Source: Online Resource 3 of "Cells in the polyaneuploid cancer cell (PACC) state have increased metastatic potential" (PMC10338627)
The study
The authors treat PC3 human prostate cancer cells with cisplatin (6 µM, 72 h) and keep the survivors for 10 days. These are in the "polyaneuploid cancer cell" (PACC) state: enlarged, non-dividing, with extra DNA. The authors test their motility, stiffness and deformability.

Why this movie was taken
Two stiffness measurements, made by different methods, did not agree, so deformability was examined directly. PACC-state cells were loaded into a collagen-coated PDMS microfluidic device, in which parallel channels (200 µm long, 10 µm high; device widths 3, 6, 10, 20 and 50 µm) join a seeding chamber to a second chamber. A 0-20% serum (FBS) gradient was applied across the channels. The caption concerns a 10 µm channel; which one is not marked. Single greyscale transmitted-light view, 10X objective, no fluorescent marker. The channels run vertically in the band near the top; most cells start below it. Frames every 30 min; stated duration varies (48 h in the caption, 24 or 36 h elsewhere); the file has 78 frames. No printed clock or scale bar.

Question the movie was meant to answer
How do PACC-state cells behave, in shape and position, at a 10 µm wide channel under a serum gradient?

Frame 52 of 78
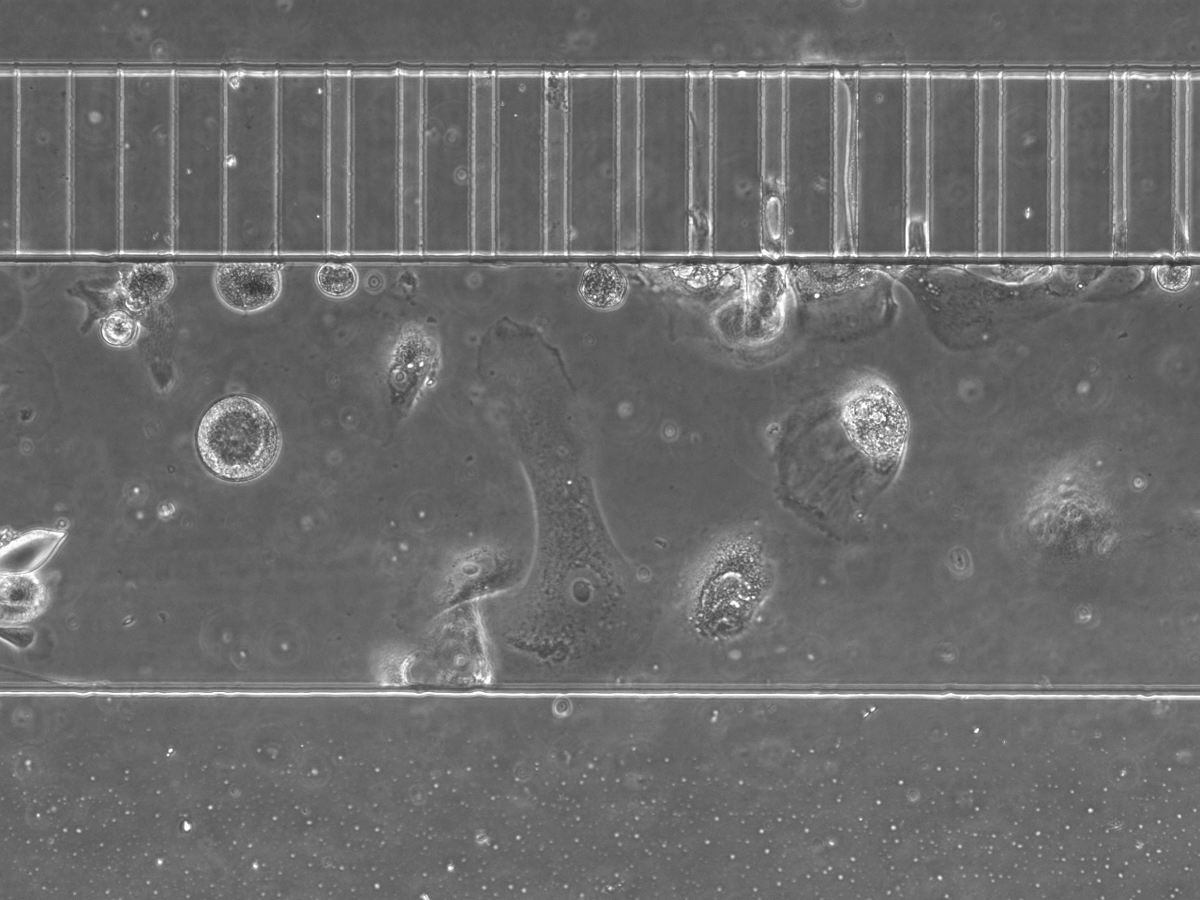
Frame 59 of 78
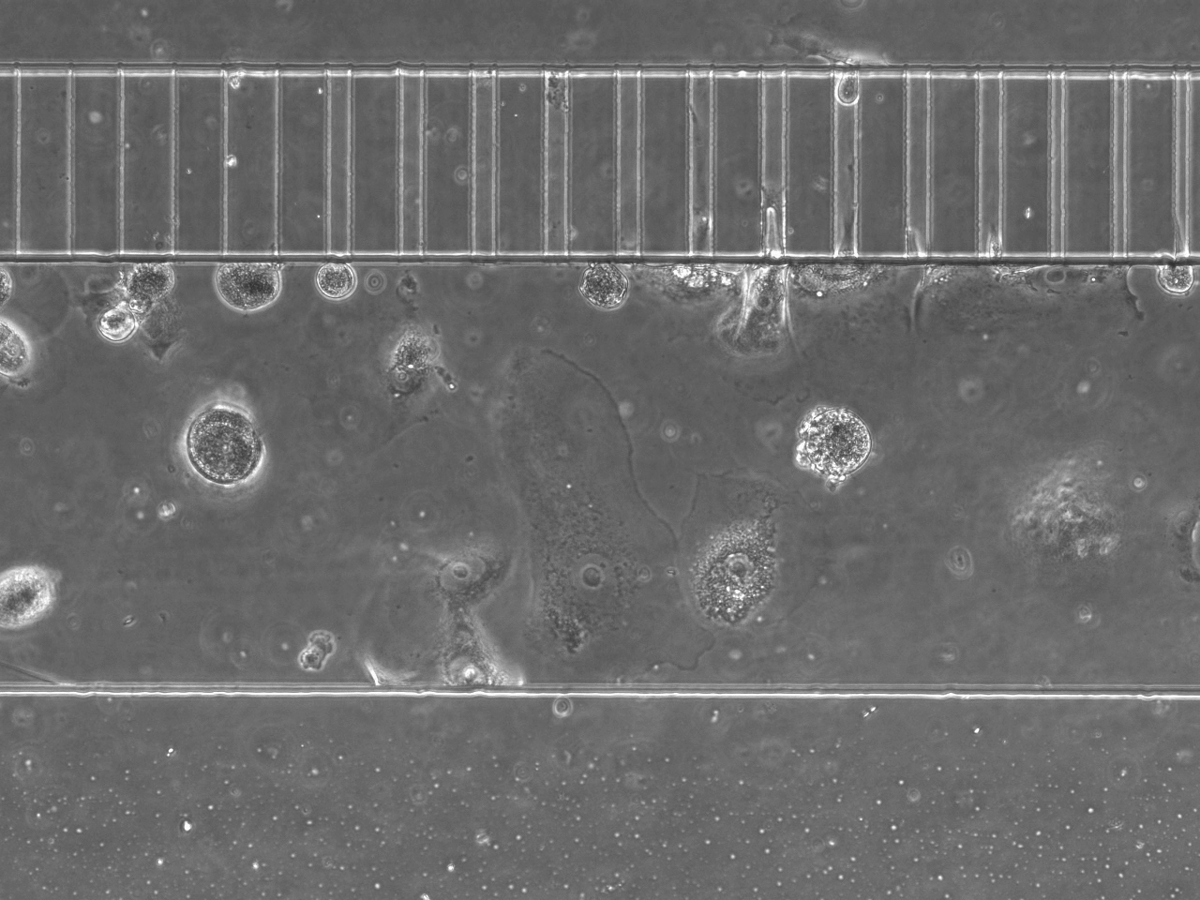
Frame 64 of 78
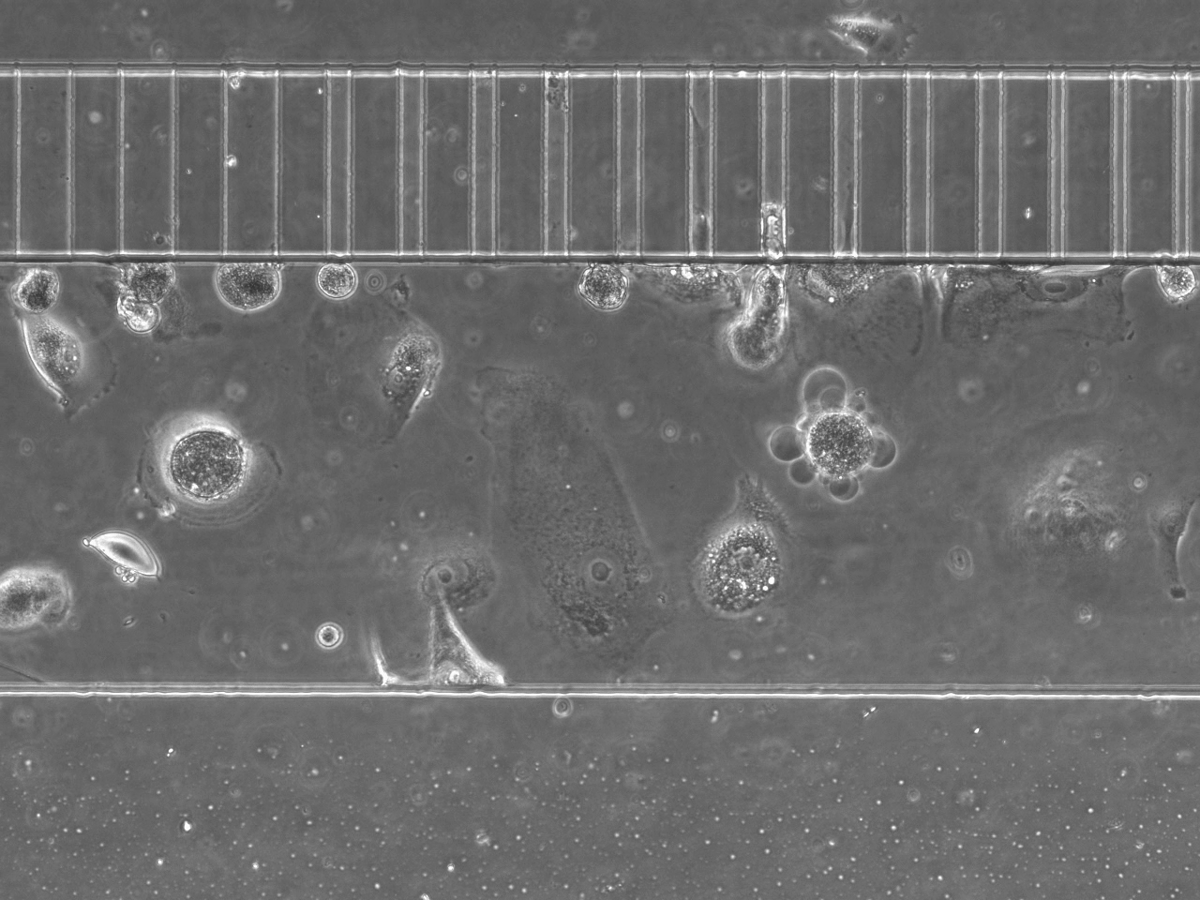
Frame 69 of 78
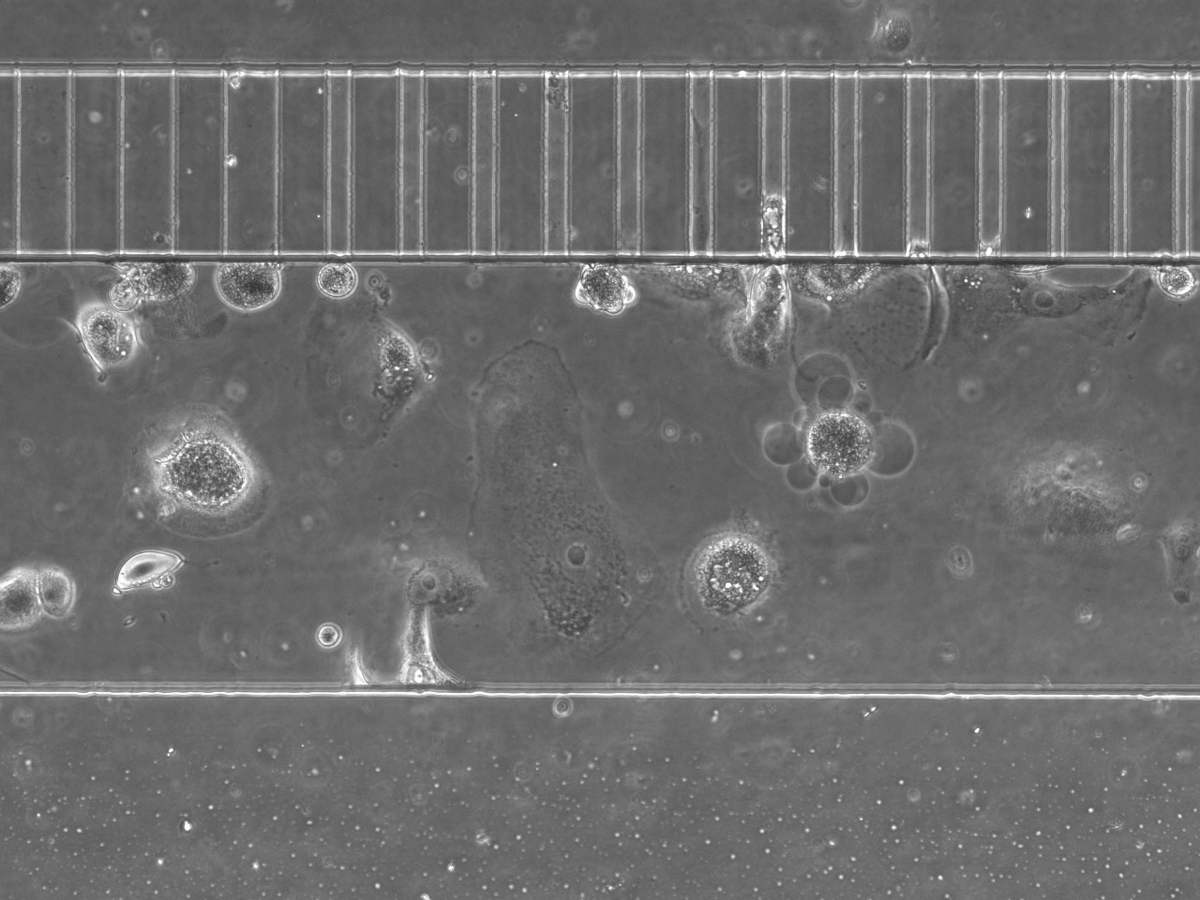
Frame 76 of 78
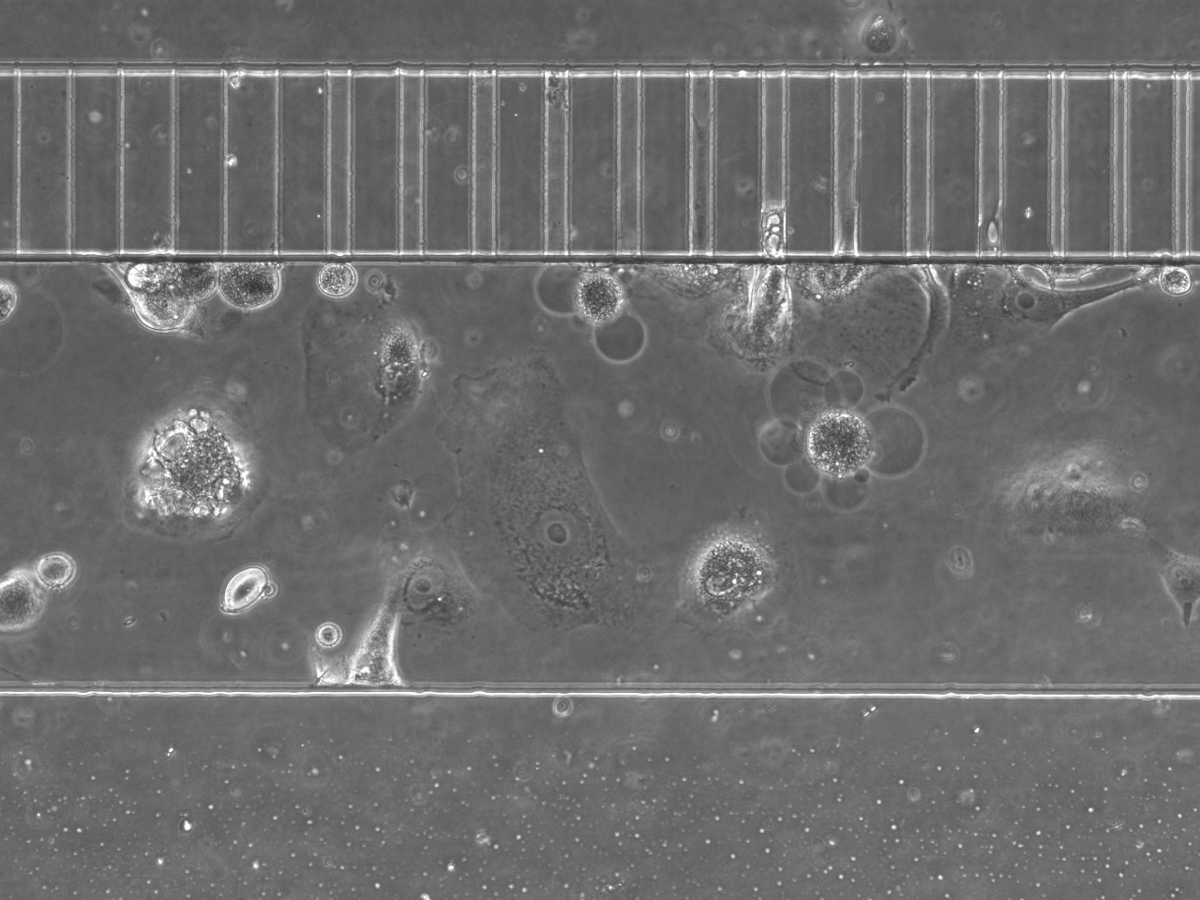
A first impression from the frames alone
A small spindle-shaped cell or fragment runs fast along the wall, then becomes an immobile sphere. Seen: a small tapered body with a long thin tail appears beside the left-edge cell at about frames 51-53. It then moves parallel to the wall at roughly 90-120 µm per hour between frames 53 and 59, taking channels as 200 µm and frames as 30 min. This is several times faster than the leading channel process (about 20 µm per hour) and faster than the giant cell's brief move. In frame 59 it is two-lobed, in frame 60 oval, and from frame 62 a sphere of about 25 µm that stays put to the end. Its size is far below that of the giant cells. Inference: it could be a small survivor or progeny that is not in the enlarged state, or a motile piece shed by a large cell. Fragments without nuclei are known to migrate. The earlier notes did not follow it. If small bodies are the fast movers, motility averages for the population could be mixed.

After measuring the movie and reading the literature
One small fast body rounds up
In a movie of drug-enlarged prostate cancer cells, one body (a single event) about the size of an ordinary cell crawls at roughly 110 micrometres per hour on a flat leading sheet with a very long thread behind it, and then becomes a motionless ball beside a giant cell.

This rests on one body in one movie, and the deciding test, a nuclear or DNA label, cannot be run on it.

Most cells here are giant, drug-enlarged PC3 cells. One object is different. Full-rate frames show a single body entering at the left edge at frame 50, spreading a flat sheet ahead and drawing out a thin straight thread behind. Between frames 55 and 58 its centroid moves at about 111 µm/h, with the 200 µm channels as ruler. By frame 58 the thread is about 220 µm long. At frame 59 the thread is gone and the body is two-lobed; by 62 it is a sphere that stays within about 2 px to at least frame 76. The first reader's observation holds, with three corrections: the shape is a fan with a thread; the path is oblique and ends off the wall; and it is visible from frame 50.

It is not flow. A loose object nearby moves the opposite way over the same frames, specks stay still, and drift is below a pixel.

What is it? Its rounded size overlaps that of rounded parental cells measured the same way (radius 10.6-14 px against median 11.5, n = 20 detections, assuming equal scale). Its spread area, about 1,700-2,400 µm² and partly clipped, lies within the paper's non-PACC range and below its PACC range, though not far below the smallest PACC. I think a whole, ordinary-sized survivor or progeny cell is most likely (50%). A fragment without a nucleus stays open (30%): no nucleus shows in the fan, though nuclei are plain in other spread cells. Against that, shedding is never seen and the thread may simply pass beneath the large cell. A small polyploid cell is the third option (15%).

Thread loss, near-contact with a giant cell's process and rounding all fall together; cause, and whether the sphere is dead, are untested.

It does not repeat in 3 other movies, from sampled frames. I could not show that it is the fastest body: automatic tracks of other cells contain large, unchecked jumps.

The source paper does not describe the event; Fig. 4c shows only the channel band. Its own regression finds no link between size and motility, which speaks against the first reader's wider worry, although the two farthest-moving PACCs are among the smallest. The averages come from another device with out-of-frame cells excluded. Motile progeny of giant cells and migration without a nucleus are both known. Real, but one event of a known kind.

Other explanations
1. Anucleate fragment shed by a large cell: ~30%. For: no visible nucleus in the flat part; thread reaches the margin of a large rounded cell. Against: the thread's apparent origin shifts along that cell, so it may only pass beneath; the object entered from off-field, so shedding was seen 0 times; the granular body at 51-52 or the bulge could hide a nucleus; the sphere is as big as a whole rounded parental cell.
2. Small polyploid (low-end PACC) cell: ~15%. Fig. 2e has PACC-labelled cells of only ~4,000-9,000 µm² and my area is partly clipped. DNA content unknown.
3. Passive drift or flow for frames 50-58: <2% (opposite motion of the loose object, attached lamella and thread). The shift between frames 58 and 60 could be partly passive recoil or drift.
4. Different objects in successive frames: <2%, excluded by full-rate frames.
5. End state: mitotic rounding unlikely (~8 h, no division); death, detachment and contact-triggered rounding cannot be separated. The front was ~50 px from the giant cell's process at 58 and nearly reached it at 59.

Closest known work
Nearest opened: PMC10338627 (source): tests size against motility, no correlation; does not describe this event. PMC7500557 (opened at passages): states that cells without nuclei can polarise and migrate in 1D and 2D (citing others); deliberate enucleation, other cell lines. PMC13455339 (opened at passages): daughter-cell clones from polyploid giant MDA-MB-231 and HEY cells migrate, autophagy-dependently; other cells and drug, no fan-thread-sphere sequence in the passages read. Abstracts only, not opened: PMC9330457 and PMC4690326 (migratory daughters of giant cells), PMC2645504 (model of cell fragmentation and locomotion), PMC3086868 (keratocyte shape and adhesion). What is left as new: only a single undescribed event in this movie, the fan-thread-sphere sequence of a parental-sized body among giant cells.

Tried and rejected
Speed comparison with other cells failed. Template tracking in Online Resources 1 and 2 gave median steps of ~2 px per frame, but 6 of 20 tracks were lost within 5 frames and others show jumps of 40-90 px, with 4-step nets of up to 108 px (Resource 2) and 138 px (Resource 1). These are probably template swaps but were not checked one by one, so I cannot claim that this body is the fastest. The tracker also failed on the body itself at its change to a sphere.
Tracing the tail to a definite parent failed: its apparent origin shifts.
Searches for spontaneous motile cancer-cell fragments gave no close match, which is not evidence of absence; the tail-retraction search returned nothing relevant.
The mask at (327, 637) before frame 59 is spurious (sphere in the background median) and was ignored.

